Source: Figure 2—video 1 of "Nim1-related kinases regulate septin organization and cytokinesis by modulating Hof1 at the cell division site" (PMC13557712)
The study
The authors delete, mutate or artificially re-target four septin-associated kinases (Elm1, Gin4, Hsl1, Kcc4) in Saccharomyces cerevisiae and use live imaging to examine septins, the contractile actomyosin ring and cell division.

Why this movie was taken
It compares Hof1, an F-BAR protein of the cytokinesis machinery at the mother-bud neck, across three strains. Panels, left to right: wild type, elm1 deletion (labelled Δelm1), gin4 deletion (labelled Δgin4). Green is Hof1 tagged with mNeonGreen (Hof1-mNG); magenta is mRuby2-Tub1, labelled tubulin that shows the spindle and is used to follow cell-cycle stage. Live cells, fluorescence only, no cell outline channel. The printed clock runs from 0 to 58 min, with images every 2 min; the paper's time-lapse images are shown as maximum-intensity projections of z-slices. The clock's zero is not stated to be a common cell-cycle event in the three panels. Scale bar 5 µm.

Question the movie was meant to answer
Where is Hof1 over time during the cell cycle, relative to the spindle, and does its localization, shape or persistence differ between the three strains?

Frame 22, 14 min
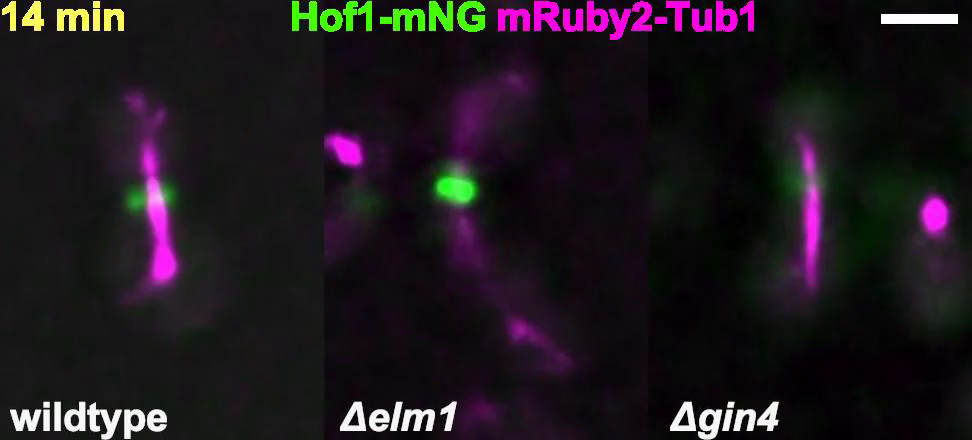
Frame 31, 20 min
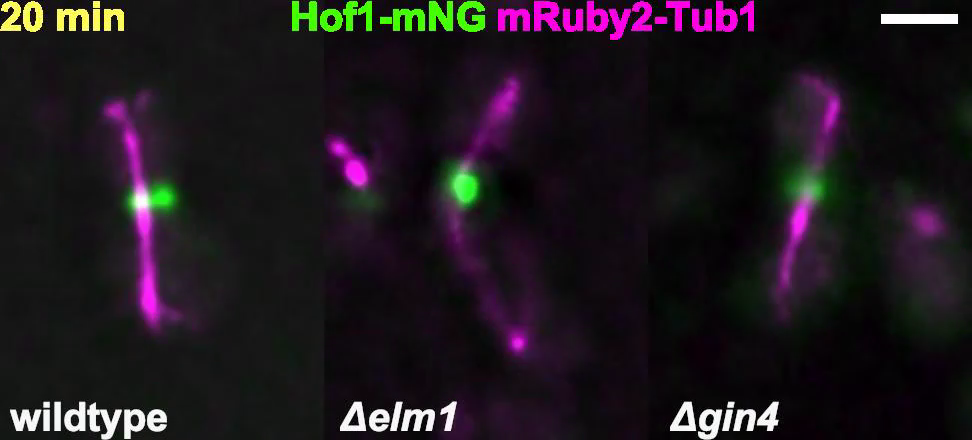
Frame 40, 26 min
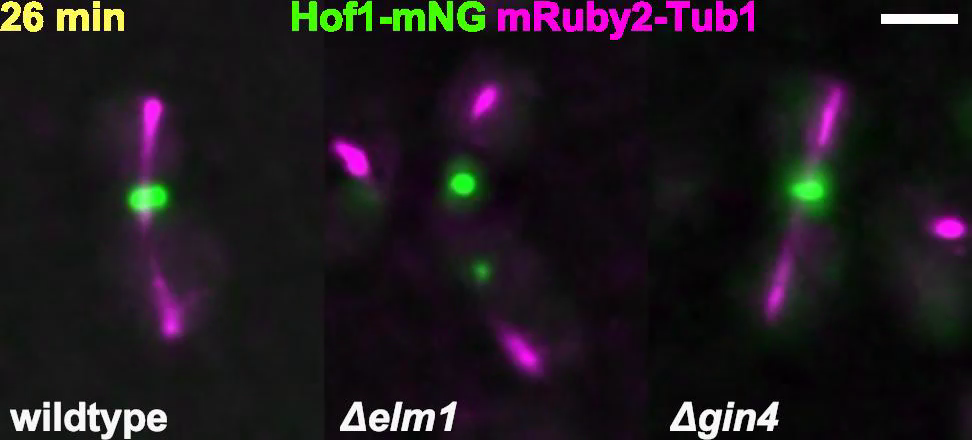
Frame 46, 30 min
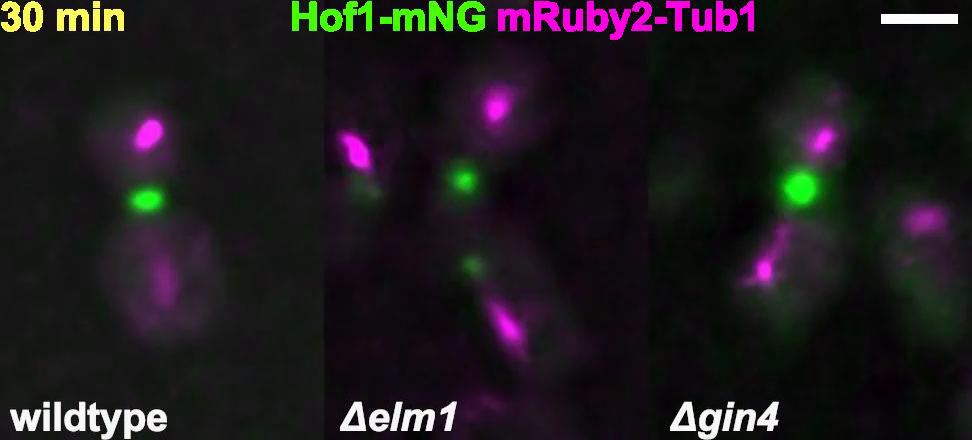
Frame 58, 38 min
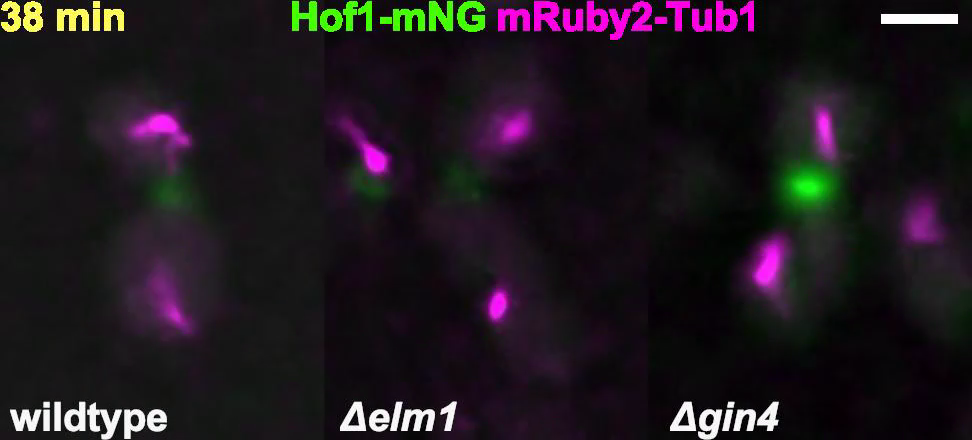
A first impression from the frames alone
A second, transient Hof1 focus forms away from the neck at mitotic exit. Seen: a compact Hof1 spot appears at 24 min, is about as bright as the neck dot at 28, is weak by 30–32 and is then lost. It lies close to the path of the spindle strand, and after breakdown the distal tubulin stub sits just beyond it. Its rise coincides with spindle breakdown and with shrinkage of the neck dot. Known: Elm1 loss can misplace septins into elongated buds. Inference: an ectopic septin patch may briefly become competent to recruit the cytokinesis machinery when mitotic exit permits ring binding, which would make it a second attempted division site under the same cell-cycle control as the neck. A tip or new bud site, or an endocytic or aggregate-like Hof1 cluster, is also possible. The neighbouring Δelm1 cell shows no such spot, so frequency is unknown.

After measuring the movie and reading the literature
A brief second Hof1 spot in one Δelm1 cell
In one dividing yeast cell lacking the kinase Elm1, a small spot of the division protein Hof1 lights up at the side of the cell about 5.7 µm from the division site, for roughly ten minutes around the moment the spindle breaks, and then disappears.

What cannot be tested comes first. No septin, Myo1 or membrane marker accompanies Hof1 in this movie, no other movie shows Hof1, and the figures were not viewable. Cause and frequency therefore stay open.

Hof1 normally sits at the mother-bud neck, on septins first and then on the contractile ring. In one Δelm1 cell a second focus appears 5.3-5.9 µm from the neck. It beats all 708 null positions in every image from 24 to 36 min, peaks at 28 min and is at noise by 38 min. At the peak it is as bright as the neck dot per pixel but holds 47% of its total signal. The first reader's observation stands, with a slightly longer tail.

The count is 1 of 2 Δelm1 divisions, the second being cut by the panel edge, against 0 of 1 in wild type and 0 of 1 in Δgin4. A bright Δgin4 dot at 0-6 min, away from a spindle break, warns that compact off-neck Hof1 may not be special to Δelm1.

The spindle breaks between 24 and 26 min. The spot is already there one image before and peaks 2-4 min after, as the neck signal becomes most compact; both then blur and fade. With one cell this is coincidence in time, not proof of shared control. The spot lies at one edge of a body about 3.3 µm wide. Nothing spans the cell, shrinks from a ring or visibly ingresses. 'Cortical spot' fits; 'second attempted division site' is not supported. An overlapping cell is unlikely, since no second spindle is seen, but not excluded.

Is misplaced septin the platform? The evidence is mixed. In the paper's single Δelm1 Cdc3 cell a band about 2.4 µm from the neck persists through spindle break. A fainter patch at 6.8 µm, closer to the Hof1 distance, exceeds its null at about 70-76 min but not at the break. The one Δelm1 Inn1 cell shows only the neck focus. The Hof1 spot is absent through most of anaphase, when neck Hof1 is high. A septin-free Hof1 cluster is nearly as likely.

The source paper analyses Hof1 at the neck and reports Cdc3 and Myo1 at the bud cortex at bud emergence. Bni5 migrating with septins in elm1Δ, PMC12591035, is the nearest published relative I opened. What remains new is one cell's transient off-neck Hof1 around spindle break. Hof1 with Cdc3, Myo1 and an outline in many Δelm1 cells would decide it.

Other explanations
1. Septin-independent Hof1 cluster on membrane or at a polarity, endocytic or secretory site; about 30%. For: absent in anaphase; no septin need be present. From 26 to 28 min the neck loses about 12,700 and the spot gains about 11,800 units, but neck saturation at 26 min makes that unusable. Against: close match in time with the neck.
2. Old division or bud site re-occupied; about 12%. For: position at the side; which compartment is the mother is unknown. Against: no bud seen there by 58 min.
3. Overlapping cell finishing cytokinesis; about 10%. Against: no second spindle or tubulin stub, no extra autofluorescent body. Cannot be excluded without an outline.
4. Focus, deconvolution or display effect on its brightness in time; about 8%. For: three z-slices 1 µm apart, deconvolved and maximum-projected, so a patch could drift into view. Against: seven consecutive images beyond 708 null positions; smooth rise and fall.

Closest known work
Nearest besides the source: PMC12591035 (opened in passages): in elm1Δ, Bni5-N-GFP partly delocalises with septins and migrates with them to the bud tip. Same: misplaced septin partner in elm1Δ. Differs: protein, bud-growth stage, tip location. What is left as new: one cell with transient off-neck Hof1 around spindle break.
PMC13557712 (source, opened in passages): Cdc3, Myo1 and Gin4 at bud cortex in Δelm1; no off-neck Hof1 in passages read.
PMC8656427 (review, opened in passages): mostly the daughter half of the septin hourglass mislocalises to the bud cortex in elm1Δ, citing Marquardt 2020 (not opened).
PMC11035697 (abstract in searches; keyword passages): mitotic-exit phosphorylation lowers Hof1-septin binding and moves Hof1 to the ring; this bears on timing and does not favour new Hof1 binding to septins at exit.
PMC3585203 and PMC3343086 (opened in passages): Hof1/Rvs167 ring assembly; Dma/Elm1 septin control; no such focus in passages seen.
Ten searches of openly licensed papers found no report of this focus.

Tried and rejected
Tubulin bleed-through (red low at the spot). Spliced frames (each image held three frames). Noise (708-position null). A ring across the body (compact at one side). A second Inn1 focus in Δelm1 (none in one cell, neck focus plain in the same view). Neck-to-spot transfer (neck saturated at 26 min). Onset at 22 min (inside the null). A far Cdc3 patch at spindle break (above the null at about 70-76 min but not at the break).

